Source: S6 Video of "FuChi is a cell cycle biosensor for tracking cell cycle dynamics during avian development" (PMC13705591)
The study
The authors made a transgenic chicken line (FuChi) that carries a fluorescent cell cycle reporter, H1.0-Fucci(CA)2, and use it to look at cell cycle phase in living and fixed embryonic tissues.

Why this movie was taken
It is part of the survey of reporter activity in living, untreated FuChi embryos, here during somite formation. mCherry-hCDT1 (magenta) alone marks nuclei in G1; mVenus-hGMNN (green) alone marks S phase; both together (whitish) mark G2/M. H1.0-mCerulean (cyan) labels nuclei throughout the cycle and is brightest on condensed chromosomes in mitosis. First part, labelled "Somites": magenta and green on the left, cyan on the right, same field; scale bar 100 µm. Somites lie on both sides of the neural tube; the tissue that has not yet formed somites is the presomitic mesoderm. Second part: magnified views of individual somites (labelled, e.g. "Somite 2"), magenta and green only; scale bar 15 µm. Confocal, one image every 15 min; a clock in minutes is printed in the first part. Embryo stage is not stated.

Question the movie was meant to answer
Which cell cycle phases are seen in the presomitic mesoderm and in the somites, where, and does this change over time?

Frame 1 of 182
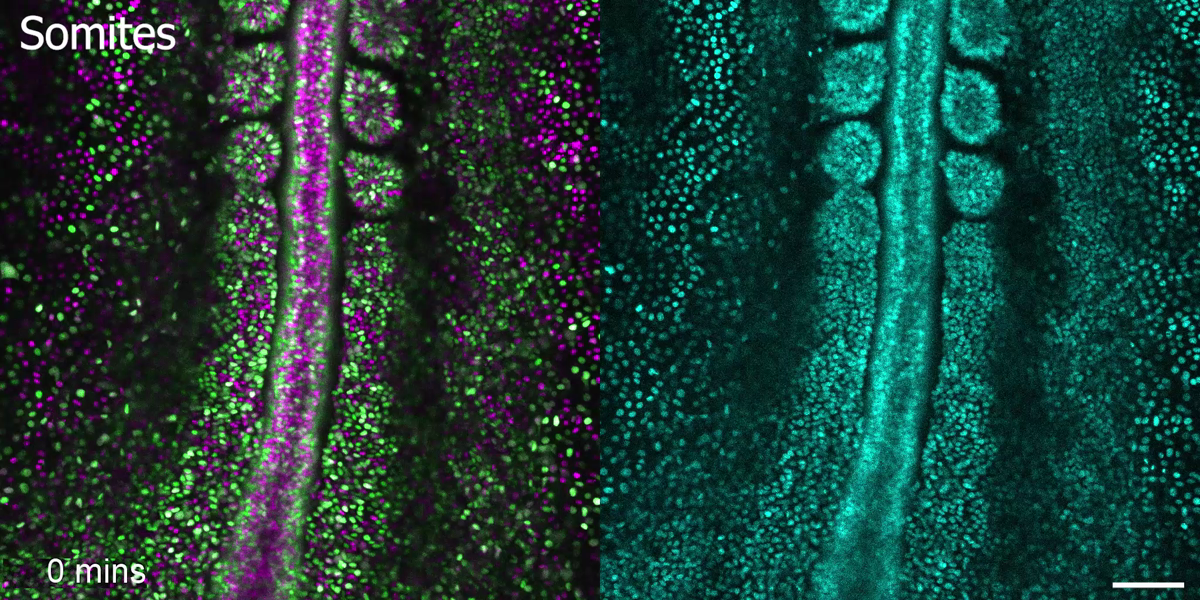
The paraxial mesoderm is segmenting here: on each side of the neural tube, loose presomitic mesoderm becomes epithelial somites, added one after another at its head-ward end. From other work, a segmentation clock and opposing signalling gradients set where boundaries form, while cells turn from mesenchyme into an epithelium with its apical side facing the somite core. The reporter follows CDT1 and geminin, which are degraded at different cell cycle stages. The movie can therefore show whether cell cycle phase changes as cells segment, and whether it depends on position.

Several somites have already separated, with clefts between them and mCerulean-labelled nuclei arranged radially around the core, as expected of an epithelium. Behind them the presomitic nuclei are still packed without such order. Both tissues are cycling asynchronously: mVenus-only S-phase nuclei are abundant in the presomitic mesoderm, mixed with mCherry-only G1 and double-positive G2/M nuclei. There is no sharp phase boundary at the segmentation front, although mVenus gains on mCherry gradually toward the tail. In the midline, G1 nuclei crowd the middle while mVenus is stronger along the neural tube's outer edges. Neural nuclei moving between apical and basal sides as they cycle could give this, but the G1 strip, clearest head-ward, could instead be notochord or floor plate; in a younger embryo of this line the notochord is a G1-rich midline rod. More laterally, G1 nuclei are common in the sparser tissue. One frame cannot show how long any phase lasts.

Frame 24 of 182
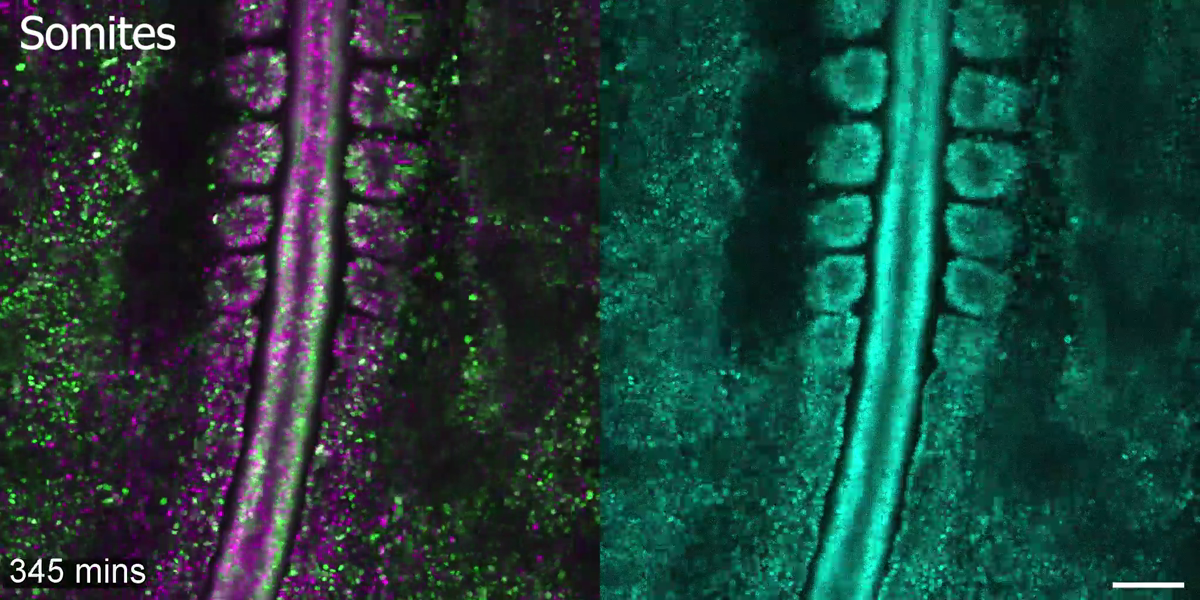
The paraxial mesoderm has kept segmenting in step on both sides of the neural tube, completing about four somites per side, with a fifth taking shape by 345 min. That is one roughly every 75–90 min, close to the 90 min known for the chick clock. Each new block first rounds up while still joined to the presomitic mesoderm, then a cleft frees it. Older somites become blockier, and several show a mCerulean-poor core ringed by nuclei, as expected when cells epithelialise and pull their nuclei away from the central apical side.

Cycling continues throughout: G1, S and G2/M nuclei coexist in presomitic mesoderm and somites, with no synchronised wave at the front. mCherry-only G1 nuclei are now commoner where mVenus dominated earlier, and this is not confined to the front: mVenus relative to mCherry falls by about half along the whole visible presomitic mesoderm and by about a quarter in the somites. The neural tube keeps its balance, so fading of mVenus alone is unlikely. This may be G1 enrichment across the paraxial mesoderm, but a dimmer, shifted focal plane could contribute; it probably also explains the loss of the lateral G1 nuclei.

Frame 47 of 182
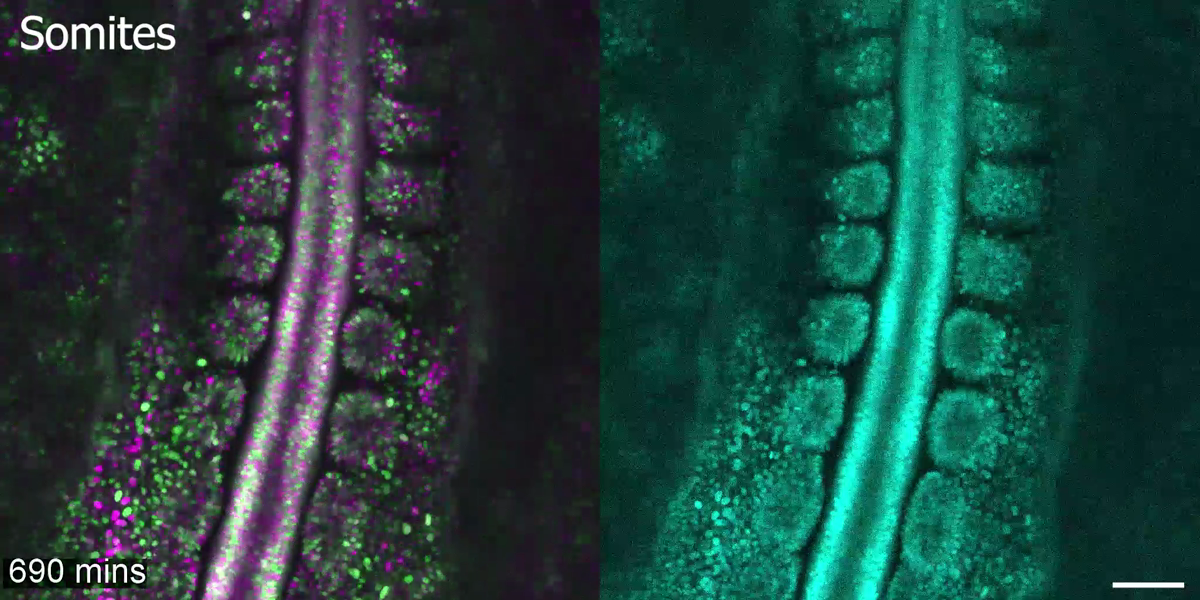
The paraxial mesoderm keeps its pace. About four more somites per side separate between 345 and 690 min, and a fifth is being outlined, so again close to one every 85 min. The two sides stay roughly in step while the tissue slides slowly head-ward. Each new block emerges long and poorly bounded, then rounds up as its cleft opens. The newest separated somites are noticeably rounder than older ones, with mVenus- and mCherry-bearing nuclei in radial spokes, consistent with elongated epithelial cells facing the core.

The G1 enrichment suggested earlier did not persist: by 690 min the segmenting region and newest somites hold many weak double-positive (G2/M) nuclei, with S and G1 cells intermixed. Segmentation therefore does not visibly require one shared phase. Bright S and G1 nuclei lie just lateral to the newest somites, probably in another tissue layer. Focus still differs along the axis, so the dimmer, less distinct cores of older somites are not evidence that their epithelium is breaking down.

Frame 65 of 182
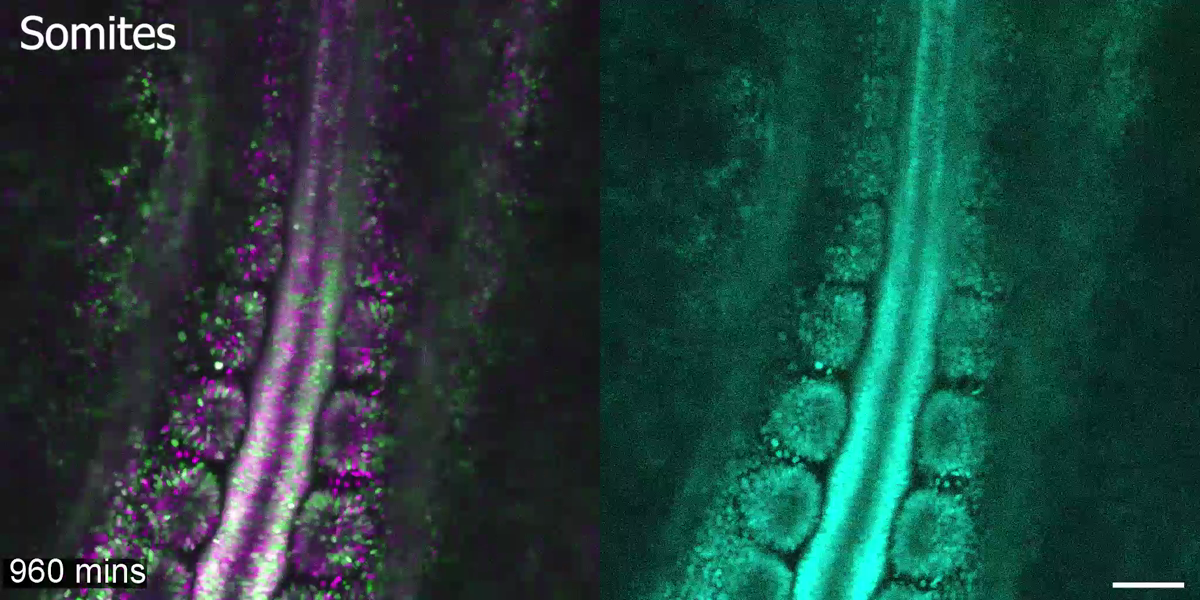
The segmentation front has now passed tail-ward out of view, so the movie follows somite maturation more than somite formation. The block being outlined on each side at 690 min separates and rounds up, and more blocks follow behind it. Too little presomitic mesoderm remains in view to test the pace again. The youngest somites hold a mCerulean-poor core inside a thick ring of nuclei, as expected of a complete epithelium.

The walls still mix S, G1 and weak double-positive G2/M nuclei in radial spokes. Lone G1 nuclei look commoner around the somite margins by 960 min, though changing focus prevents a firm count.

Small bright nuclei now line the clefts and lateral surfaces, probably endothelial precursors or other migrating cells. One in a cleft seems to stay bright from about 780 to 960 min, too long for ordinary mitosis; it could be a dying cell. Head-ward, blocks give way to sparse nuclei, which could reflect sclerotome dispersal or simply a different depth.

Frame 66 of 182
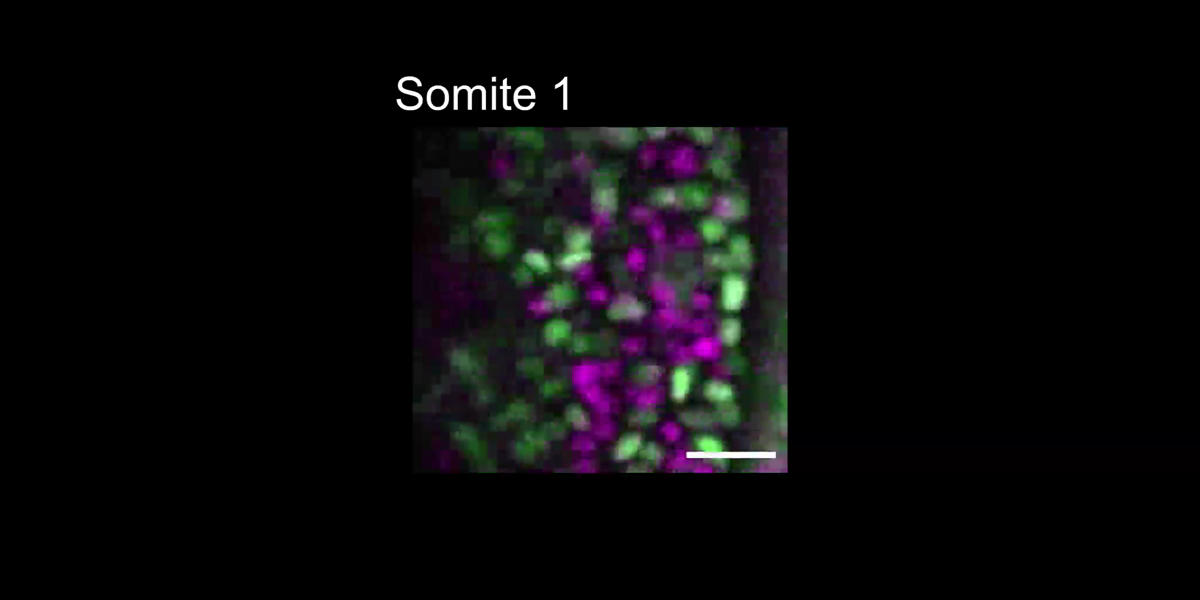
The movie cuts here to a close-up of one block of paraxial mesoderm beside the neural tube, so the difference from 960 min is a change of view, not a change in the tissue. The nuclei match those at 0 min in the wide view: this is presomitic mesoderm two blocks behind the last free somite, with no open cleft or clear ring of nuclei.

At this scale the phases look partly sorted. mCherry-only G1 nuclei crowd the interior, while mVenus-only S-phase and pale double-positive G2/M nuclei line the medial edge beside the neural tube and recur laterally. My earlier "intermixed" was therefore too coarse, at least for this block.

At about this stage in other chick embryos, the medial cells already form a cuboidal epithelium with round nuclei held on the outer, basal side, while the interior is still mesenchyme (PMC2759537). The neat medial row fits that layer, so the interior G1 cells may be mesenchymal core cells cycling differently from the edge. Early interkinetic nuclear migration is the alternative: in other epithelia, S-phase nuclei lie basally and daughters begin G1 near the apical side, here the core. Following single nuclei would separate these.

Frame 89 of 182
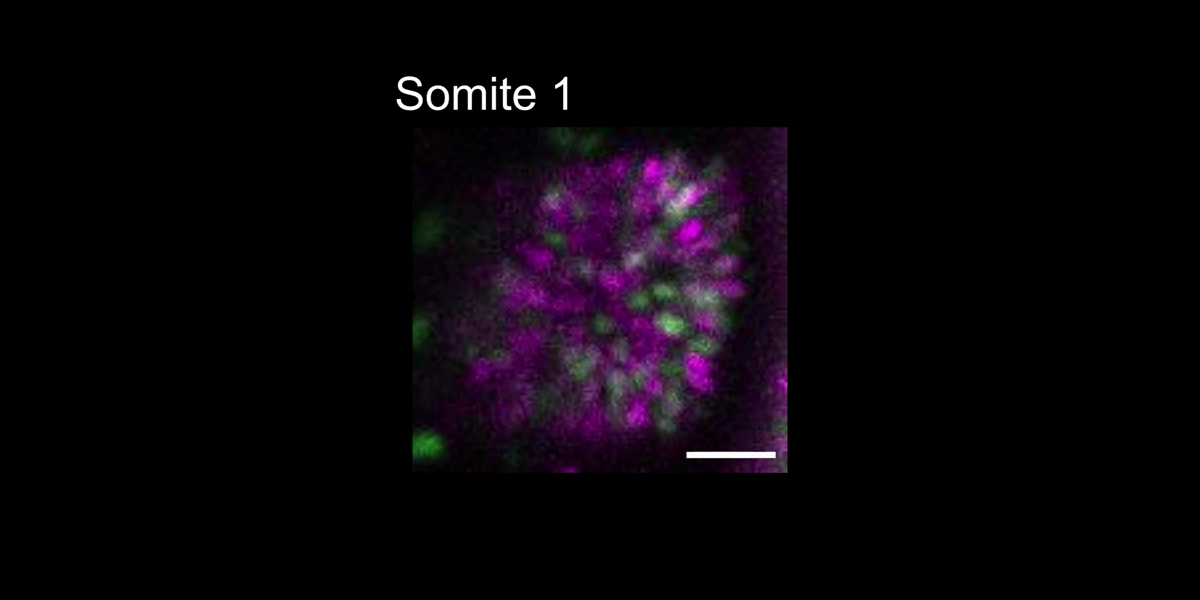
This block of presomitic mesoderm turns into an epithelial somite, confirming that the close-up began before segmentation. Its images match the wide view one for one, so they are 15 min apart. The block stays continuous with its neighbours for about an hour, is freed head-ward at about one and a half hours and tail-ward at about two and a half, and is a rounded rosette of elongated, radial nuclei by nearly three. Segmentation is thus fast, and the following three hours mostly keep that architecture.

The early phase sorting does not last. mVenus drops by half across the whole close-up after its first image, but not in the same nuclei in the wide view, so that paling is a display change. In the wide view the medial edge moves from mVenus-rich to mCherry-rich over two and a half to three hours, with patches of G1 nuclei in the finished wall, while the interior gains mVenus for about an hour and a half before turning mCherry-rich too. A local cohort may have gone through S and G2 and divided, but without tracked nuclei, rearrangement is equally possible. G1 nuclei on the basal side also weaken the idea of a strict apical–basal phase order.

By the end, the core looks filled and S and G2/M nuclei cluster medially, while the lateral part is dimmer and mostly G1; a shifted focal plane could explain much of this.

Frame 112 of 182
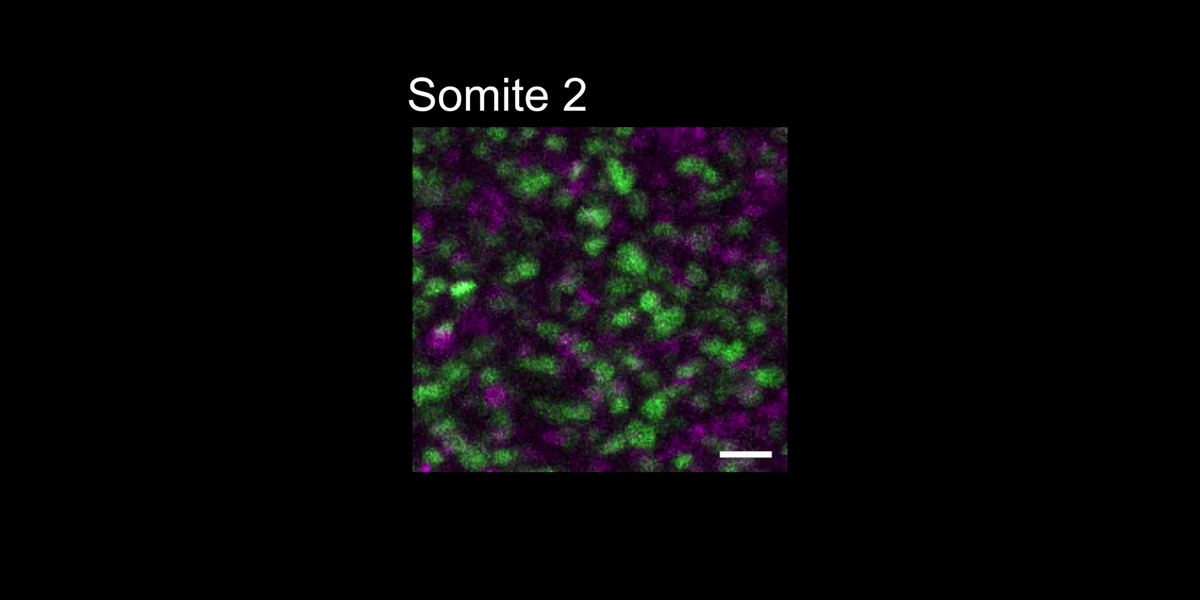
The first somite stays a discrete block for roughly four more hours, and G1 nuclei dominate the look of its wall. The pale double-positive G2/M nuclei on the medial side dwindle in the close-up, which shows mVenus weakly. In the wide view at the same times the wall still mixes double-positive with G1 nuclei, both reporters dim, and the mVenus-to-mCherry balance falls no faster than in the adjacent neural tube. A further move into G1 is therefore not established. Small S-phase and G2/M nuclei gather laterally, so the medial-lateral difference I described was temporary. Whether these are cycling somite cells or another layer is unclear. The large mVenus-bright nuclei outside the margin probably belong to a neighbouring tissue.

The movie then cuts to a second, wider view of presomitic mesoderm, apparently well before segmentation: there is no cleft, core or radial order. It does not match the first recording, so it is probably another one. S-phase nuclei dominate here, with fewer, dimmer G1 nuclei between them and few G2/M, and this changes little in nearly two hours. mVenus is displayed more strongly than in the first close-up, so the contrast cannot show a shift with maturation; this block must be followed.

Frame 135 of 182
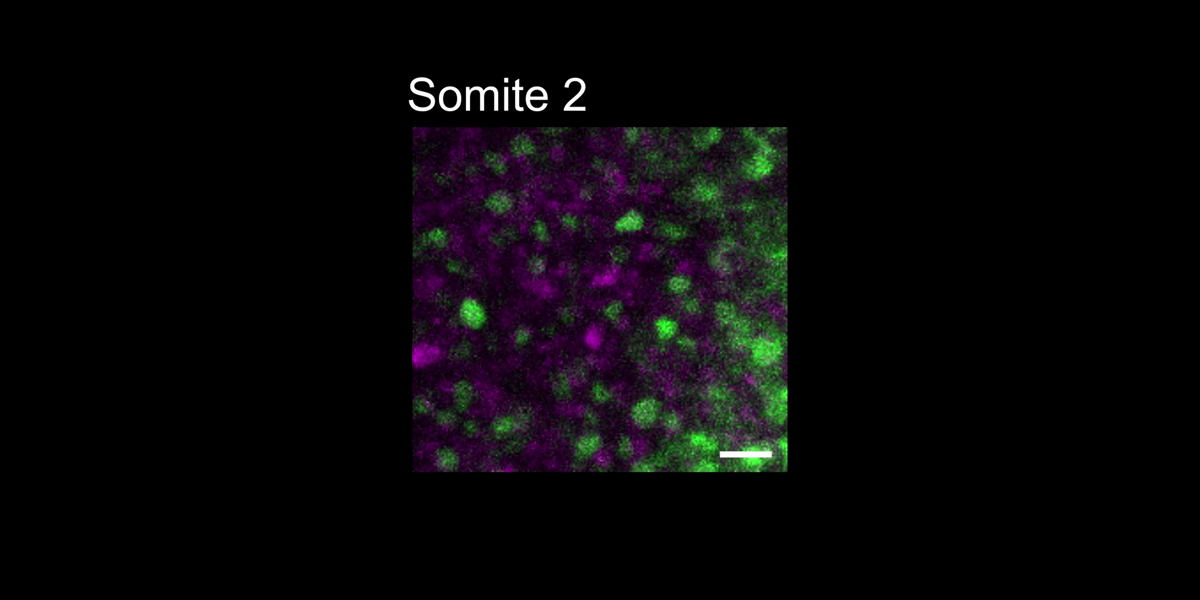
The presomitic mesoderm in this block loses many of its S-phase nuclei while still unsegmented, leaving G1 as the commoner phase in the interior. For about the first four hours, assuming 15 min per image, mVenus-only S-phase nuclei remain abundant. Over roughly the last one and a half to two they thin out, from about 50 to about 35 bright nuclei away from the dense edge, leaving dim mCherry-only G1 nuclei across the interior. I see no clear cleft or radial order, so the change comes before epithelialisation here. mCherry does not rise as mVenus falls, so the growing G1 share comes from fewer S-phase nuclei rather than visibly more G1 nuclei. One bright G1 nucleus seems to persist for about three hours, hinting at a long G1, though its identity between images is not certain.

Along one side, a dense band of mVenus-positive nuclei builds up, so G1 interior and S-phase edge now resemble the start of the first close-up. The band may be a neighbouring tissue sliding in, since it is blurred and continuous with the margin. Cells could be finishing S phase and dividing into G1, an S-to-G1 trend, but tissue movement or a deeper focal plane could equally replace one population with another.

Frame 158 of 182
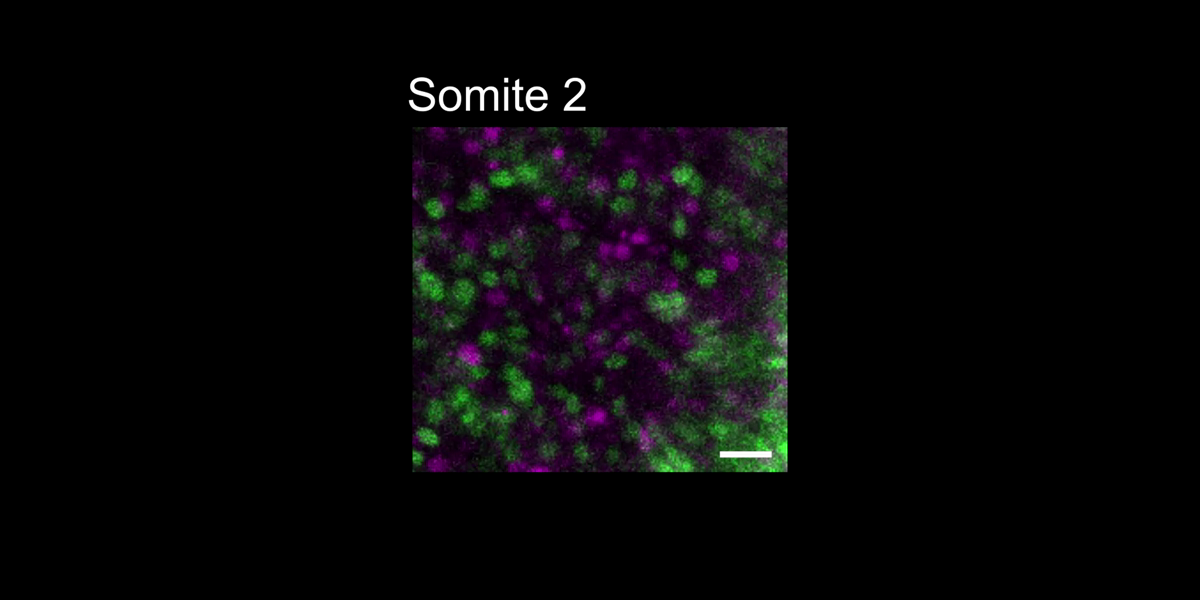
The block is probably beginning to segment, and its phases sort as they did in the first close-up. Over roughly the last two hours, at 15 min per image, a narrow nucleus-poor gap appears across its upper part, with small mCherry-only G1 nuclei gathered along it. It could be an early cleft, though no closed boundary or clear radial wall is visible yet.

mVenus-only S-phase nuclei become commoner again along the side away from the dense mVenus band, while the centre keeps dim G1 nuclei and becomes emptier. My S-to-G1 trend was therefore not one-way: cells may be re-entering S phase at the future basal edge, although incoming cells or a sharper focal plane could also explain this. S at the edge and G1 inside again fits early interkinetic nuclear migration, but no nucleus is seen making that trip.

A bright interior G1 nucleus seems to persist for nearly four hours before vanishing, which favours a long G1 in some cells if it is one nucleus throughout.

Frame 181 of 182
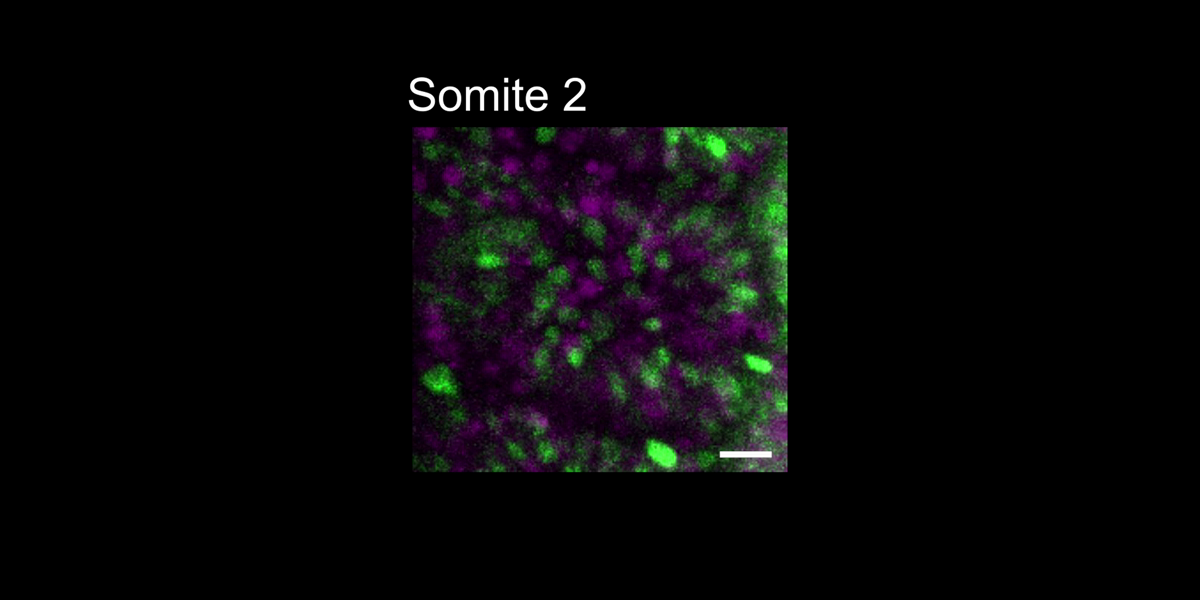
The block has become a somite. Within about two hours, at 15 min per image, its nuclei lengthen and point toward a common centre, clearest on the side where the dense mVenus band lay. Cells there have probably epithelialised, so at least part of that band was the somite's own wall, not only a neighbouring tissue as I suggested. Nucleus-poor gaps then partly outline the block, though no complete cleft is visible.

The phase sorting loosens again. mVenus-only S-phase nuclei now sit among G1 nuclei in the centre as well as in the wall, with a few pale G2/M nuclei. Neither a one-way S-to-G1 shift nor a fixed S-edge, G1-core pattern therefore holds here. Whether this somite has a smaller G1 share than the first cannot be judged, because the two close-ups show the reporters at different relative brightness.

Over the last two hours or so, a few large, very bright S-phase nuclei appear around the margin, some flattened along it. They may be endothelial precursors or neural crest, but a changing focal plane could also bring them into view.

